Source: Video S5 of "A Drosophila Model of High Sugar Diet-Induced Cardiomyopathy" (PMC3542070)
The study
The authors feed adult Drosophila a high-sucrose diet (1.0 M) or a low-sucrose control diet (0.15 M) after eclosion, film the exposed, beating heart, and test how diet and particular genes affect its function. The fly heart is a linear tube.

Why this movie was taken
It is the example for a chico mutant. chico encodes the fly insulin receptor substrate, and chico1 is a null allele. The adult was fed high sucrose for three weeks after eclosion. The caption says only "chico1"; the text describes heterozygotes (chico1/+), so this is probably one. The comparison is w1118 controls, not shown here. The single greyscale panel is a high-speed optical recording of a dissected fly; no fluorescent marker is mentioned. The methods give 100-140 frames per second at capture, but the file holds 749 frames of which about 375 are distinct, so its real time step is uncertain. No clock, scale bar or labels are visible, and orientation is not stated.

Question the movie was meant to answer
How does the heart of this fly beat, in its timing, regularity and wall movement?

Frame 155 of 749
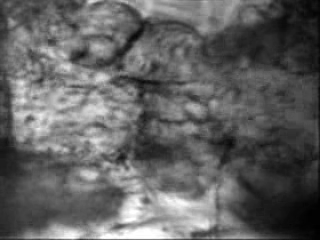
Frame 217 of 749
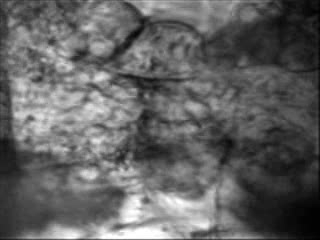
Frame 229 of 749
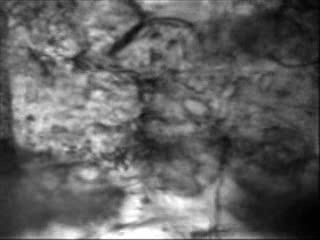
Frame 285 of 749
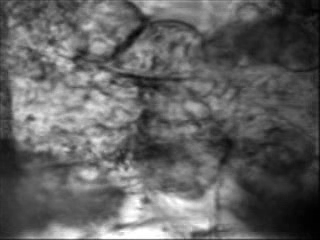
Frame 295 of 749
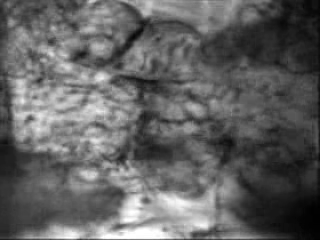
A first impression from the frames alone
The one-sided drag falls near the midpoint of the long gap, as if it were a beat this segment did not join. Seen: squeezes fall at about 151 and 289, and the drag peaks near 221, so the gap splits into about 70 and 68 frames. Those halves resemble the later true intervals of about 68 and 66. At 229 the rounded cell's lower edge has the same outward, angular look as in the pre-squeeze widening (1, 150), but no forked line, inward overshoot or clear space follows. Inference: another part of the heart may have contracted on schedule and pushed haemolymph or pulled tissue here, while the impulse failed to enter this segment. The longest pause would then be a local conduction failure within a merely slow rhythm, not a silent pacemaker. The alternative of two dropped 46-frame beats (3 x 46 = 138) fits less well, since nothing is seen near 197 or 243. Against it: both flanks move the same way, the return takes tens of frames, and a single coincidence cannot be excluded.

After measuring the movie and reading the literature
Sideways tug during a long heartbeat pause
In the longest pause of this fly's heartbeat the tissue is tugged diagonally near the middle of the gap, but the tug is largest off the heart and the one other tug in the movie is not mid-gap, so the timing is weak evidence for a beat that this piece of heart failed to join.

What cannot be tested comes first. Only this stretch of heart is in view, with no calcium signal and no resolved muscle, so the source of the tug is unseen.

The heartbeat slows, pauses for 138 frames between squeezes at 151 and 289, then recovers and speeds up. One event stands out in the pause. From 219 the tissue is carried up and left, is furthest at 223-225, and returns slowly to an offset that the next beat removes. It starts at 0.51 of the gap, so the reader's timing is right for this event.

Its shape differs from that of a pre-beat widening. In all 11 of 19 beats where a widening was caught, the walls separate, upper wall up and lower wall down. In the drag both walls go the same way, and tissue at the upper right, off the tube, moves outward 9 px or more. That happens in 2 of 2 drags; in none of 19 beats does it exceed 3.4 px outward (the beat at 405 was left out because a drag runs into it).

The timing argument is weak. The intervals on either side are 46 and 50, and nothing moves near 197-200. The movie's other drag starts at 0.82 of its interval, which is one of the two 66-frame intervals used as the yardstick. Related but not identical excursions in two of five other movies fall at about 0.18 (Video S3) and 0.38 and 0.8 (Video S7, a low-sucrose control). Only 1 of these 5 events is mid-gap.

Several measurements go against an extracardiac tug. Template matching shows that the pull is diagonal, with a large part along the tube. The right side widens by 3.4 px. In drag 2 the left part narrows by up to 2.3 px while the rest widens by about 4 px, and a full squeeze follows. In Video S7, 1 of 2 measured events has both left walls moving in, short of a full beat, while the right is pulled left. Partial contractions elsewhere in the heart therefore remain a serious rival.

The paper reports slow, irregular beating in chico flies and does not show or mention the drag. The nearest paper opened, PMC4087024, reports asystoles and ectopic beats in aged fly hearts. What is added here is one tug within one pause and another before a beat, in one fly.

I put an extracardiac pull at about 50%, a contraction elsewhere in the heart at about 40%, of which the on-schedule blocked beat is about 13%, and other causes at the rest. Imaging several segments at once with calcium would decide.

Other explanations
1. Incomplete or non-propagated contraction elsewhere in the heart, at any phase: about 40% in total, including rival 2. For: the four points listed against the best explanation. In Video S7 at 487 both left walls go inward (+6.8 and -4.1 px; the full beat at 493 gives +15.5 and -10.5) while the right is pulled left; at 81 the upper left goes +9.0 but the lower left only -1.3, so only 1 of the 2 measured S7 events is clearly two-sided. Against, for drag 1: no narrowing in view (left -0.3 px), motion largest off the tube, slow return.

2. The reader's version, an ON-SCHEDULE beat not joined here: about 13%, a part of the 40%. For: 70 + 68 frames, close to the later 66s. Against: adjacent intervals are 46 and 50; one of the two 66s contains drag 2; of 5 events timed in three movies (phases about 0.51, 0.82, 0.18, 0.38, 0.8) only 1 is mid-gap, though those in S3 and S7 may differ in kind. A random event falls within 5 frames of the middle of a 138-frame gap about 7% of the time (window chosen afterwards). The lack of narrowing here does not itself refute it, because a blocked beat would give none.

3. Two silent 46-frame beats: predicts no visible event, so not excluded, but does not explain the drag.

4. Stage bump, focus or splice: under 5%. Fixed landmarks stay put, no duplicate kept frames, slow recovery. The remaining 5-10% is unknown causes.

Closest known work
NEAREST, opened in passages: PMC4087024, aged Drosophila hearts with more asystoles and ectopic beats, by calcium imaging in a semi-intact preparation. Same: long pauses and extra events. Differs: recorded at the conical chamber; no tissue drag within a pause in the passages read. What is left as new is small: one described tug inside one pause, plus one before a beat.
PMC10822924 (passages read): alary muscles join heart to body wall; early studies found no consistent link between their contraction and heart rate. Same: a possible source of a beat-independent tug. Differs: no such recording in the passages read.
PMC2944847 (passages read): mosquito ventral abdominal contractions. Differs: intact insect, in bursts, correlated with anterograde heart periods.
PMC5459509 (word search within it): nothing relevant found.
PMC3003684 (not opened): tropomyosin mutant arrhythmia.
Ten title-and-abstract searches found no paper describing this drag.

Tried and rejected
My first draft called the pull mainly perpendicular to the tube; template matching shows it is diagonal, so that argument is withdrawn and the off-field heart contraction raised. First-pass landmark tracking jumped or saturated on several patches, as did one border patch in a check (match 0.65-0.68), not used. A double-exponential fit to the recovery failed. The direction of beat travel was not established: a beat spans about three distinct frames. Real time is not known; all timing is in file frames.

